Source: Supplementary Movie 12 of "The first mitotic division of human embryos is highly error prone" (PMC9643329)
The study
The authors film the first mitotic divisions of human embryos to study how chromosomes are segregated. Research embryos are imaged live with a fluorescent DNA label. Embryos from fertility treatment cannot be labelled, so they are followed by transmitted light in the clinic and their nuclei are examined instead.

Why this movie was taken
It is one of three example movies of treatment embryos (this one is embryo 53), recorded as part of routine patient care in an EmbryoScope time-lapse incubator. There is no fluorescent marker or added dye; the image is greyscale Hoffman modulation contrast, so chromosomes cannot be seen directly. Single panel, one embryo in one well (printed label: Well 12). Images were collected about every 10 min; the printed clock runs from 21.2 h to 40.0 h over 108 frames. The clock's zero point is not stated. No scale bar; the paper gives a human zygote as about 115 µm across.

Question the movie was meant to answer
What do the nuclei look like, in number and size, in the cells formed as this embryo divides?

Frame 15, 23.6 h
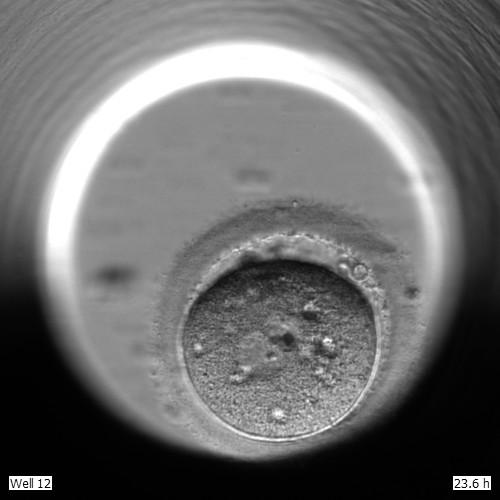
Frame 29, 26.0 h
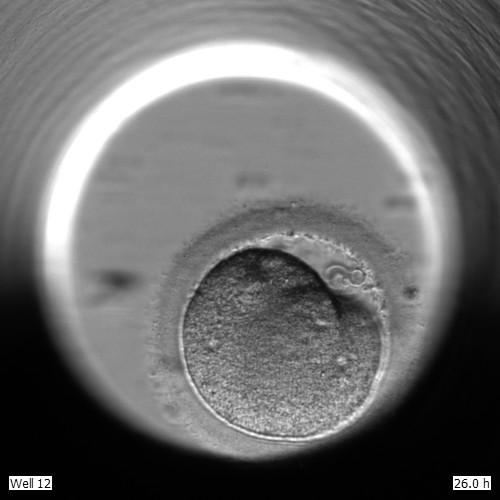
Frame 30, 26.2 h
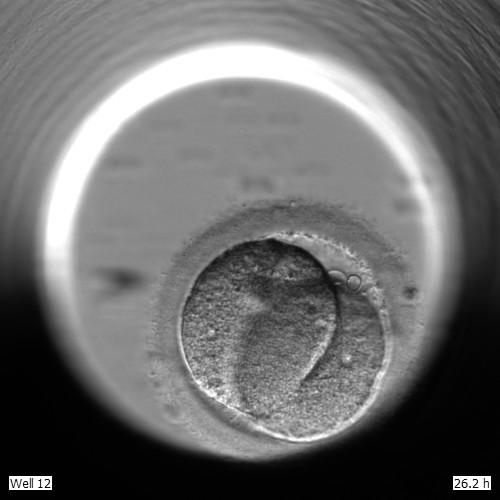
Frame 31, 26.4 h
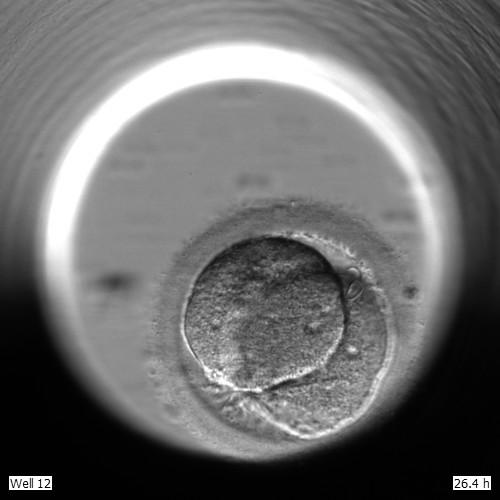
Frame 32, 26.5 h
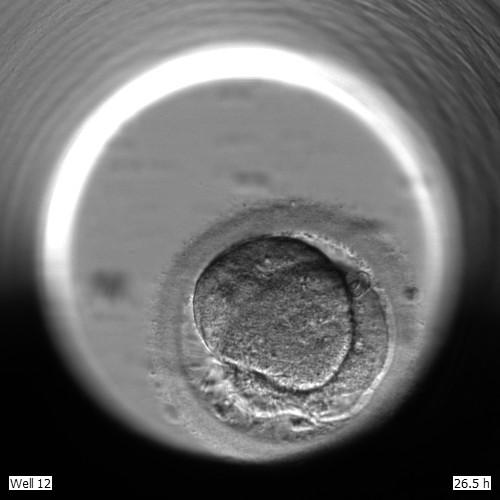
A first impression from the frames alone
Scattered 10 µm bodies lose their round shape together with the pronuclei. Seen: about half a dozen sharp round bodies keep their shape for over 2 h. In the same steps in which the pronuclear outlines dissolve (23.6-23.8 h), several become ragged. Most are gone by 24.3-24.8 h, although at least one near the flank persists. The notes took persistence of a few as evidence for vacuoles, but collective loss timed to mitotic entry is the more striking behaviour. Inference: some may be bounded by membrane that disassembles at mitosis, such as extra small nuclei (micropronuclei) or ER-related or annulate-lamella aggregates, with a different inert class surviving. If any hold chromatin, the zygote carried extra nuclear bodies before its first division. Movement out of focus as the cell rounds is the main alternative.

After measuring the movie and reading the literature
Round bodies in zygote deform as pronuclei dissolve
In one human IVF zygote, three of seven tracked round bodies in the cytoplasm lose their shape in the same half hour as the pronuclei dissolve, while two clearly outlast it; an unstained, single-plane film cannot show whether the three dissolve or move out of focus, or what any of them is.

The deciding tests could not be made. The film has one focal plane and no label, so it cannot separate a body that dissolves from one that moves in depth, or say what the bodies are. It is one embryo, and neither of the two other clinical films opened has similar bodies.

What is seen: before its first division this zygote holds at least seven tracked round bodies besides its two pronuclei, roughly 10 µm across; measured spacing of 5-9 µm is a lower bound. In 3 of 7, shape is lost from frame 14: one becomes a rod, one ragged, one smears. The pronuclear outlines are clear at frame 14, faint at 15, gone at 16. The three signals fall from 54-90 at frame 13 to 9-24 at frame 24, within bare cytoplasm (95th percentile 27).

The other four go against 'collective loss'. One begins shrinking about 40 min earlier, one fades slowly, and two remain well above background more than an hour later. One of these is pinched at frames 16-17, and at 18 a clean sphere stands 8 µm away: it re-rounded, or another body came into view. Two fading bodies also re-brighten briefly, which suits movement. Nor do the bodies demonstrably lead the pronuclei, whose contrast drops in the same 10-min frame.

Gross focus change is unlikely: medium texture, rim position and rim sharpness are nearly steady, though sharpness dips slightly at frame 16. The cell flank rounds up at frames 15-17, so individual depth movement is a serious rival (32%).

What they are is inference. All seven shade like the pronuclei, suggesting contents thinner than cytoplasm, not fat. But the nucleolar control had the expected opposite sign in only 3 of 5 frames, and although all seven exceed the first pronucleus in contrast, at frame 13 only three clearly exceed the second. Contrast therefore does not tell fluid from nucleoplasm. I favour vacuole-like or dilated ER sacs disturbed at mitotic entry (45%).

Extra nuclei are possible (14%). In the paper's embryo 3457 a labelled micropronucleus loses its outline one frame before the pronuclei, and 2.1PN small pronuclei average 10.2 µm. Seven of them, with no nucleoli seen and two surviving breakdown, is unlikely.

In Movies 10 and 11 other inclusions persist through pronuclear fading. I found no mention of these bodies in the passages read, but the supplementary pages and five figures were not viewed. The authors scored several focal planes; following each body through them at 23.3-24.8 h would settle the first question.

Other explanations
1. Movement of individual bodies out of the focal plane: about 32%. Test (other planes) could not be run. For: flank rounds at frames 15-17; D and E shift right by about 8 µm; C and G re-brighten; a sphere appears at frame 18. Against: C becomes a rod and D ragged at frame 14, before the visible rounding, where defocus should give a broader round blur; no gross focus change.
2. Micropronuclei: about 14%. Test (DNA label) could not be run. For: nuclear-like shading sign; at frame 13 four of seven match PN2's contrast; about 10 µm size; the micropronucleus in embryo 3457 loses its round outline one frame before the pronuclei (n = 1); 2.1PN small pronuclei average 10.2 µm. Against: seven is far beyond one; no nucleolar body resolved in any, though resolution is poor; E and F last an hour or more after breakdown.
3. Annulate lamellae or other ER aggregates dissolved at mitosis: about 7%. Untested; timing fits 3 of 7.
4. Focus jump, splice or compression artefact: about 2% (controls).

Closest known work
Nearest: PMC9643329 (source, opened), Fig. 3c/Movie 8: one labelled micropronucleus dissolving with the pronuclei. Left as new: in one unlabelled zygote, 3 of 7 bodies lose shape at that time and 2 clearly do not; their identity is unknown.
PMC11224203 (opened, keyword passages): 2.1PN zygotes, small pronuclei 10.2 µm, breakdown timing analysed for large and small PN. Same: size and stage. Differs: one small pronucleus with a nucleolus.
PMC11199590 (opened, keyword passages): bright-field cytoplasmic granules in human zygotes that take up DNA and tubulin dyes. Differs: no collapse in the passages read; warns that dye uptake alone is not proof of chromatin.
PMC8695965 (opened, keyword passages): smooth ER clusters and blastocyst outcome. Differs: nothing read on their fate at breakdown.
PMC5691257 (opened, keyword passages): early fertilisation abnormalities, late extra pronuclei. Differs: no body collapse read.
PMC8713988 (not opened; abstract only): zygote shape change and cytoplasmic flow.
Searches on vacuole, ER-cluster and annulate-lamella dynamics found no direct match, but reach only open-access titles and abstracts.

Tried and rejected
A first shading script returned nothing, rewritten as a check. The automatic blob count (6-9 before fading, 1-5 at frames 20-28) includes pronuclei and scales to background, so it is not relied on. Coarse texture falls at pronuclear fading in 3 of 3 clinical movies (10.2 to 6.5, 6.3 to 4.0, 8.2 to 5.9), but the mask includes pronuclei; in a pronucleus-free box of this film the change is small (about 6.1 to 5.2, back to 6.5 at frame 23), so no claim. The Movie 11 cluster's dipole (+83, +70) has the same sign as the bodies, yet it persists; its irregular shape makes the sign unreliable. Reappearance after division cannot be tied to the zygote bodies. The claim of a 10-20 min lead over the pronuclei was dropped: PN1 contrast falls in the same frame. 'At least three persist' was narrowed to two, because A sits at the noise limit.

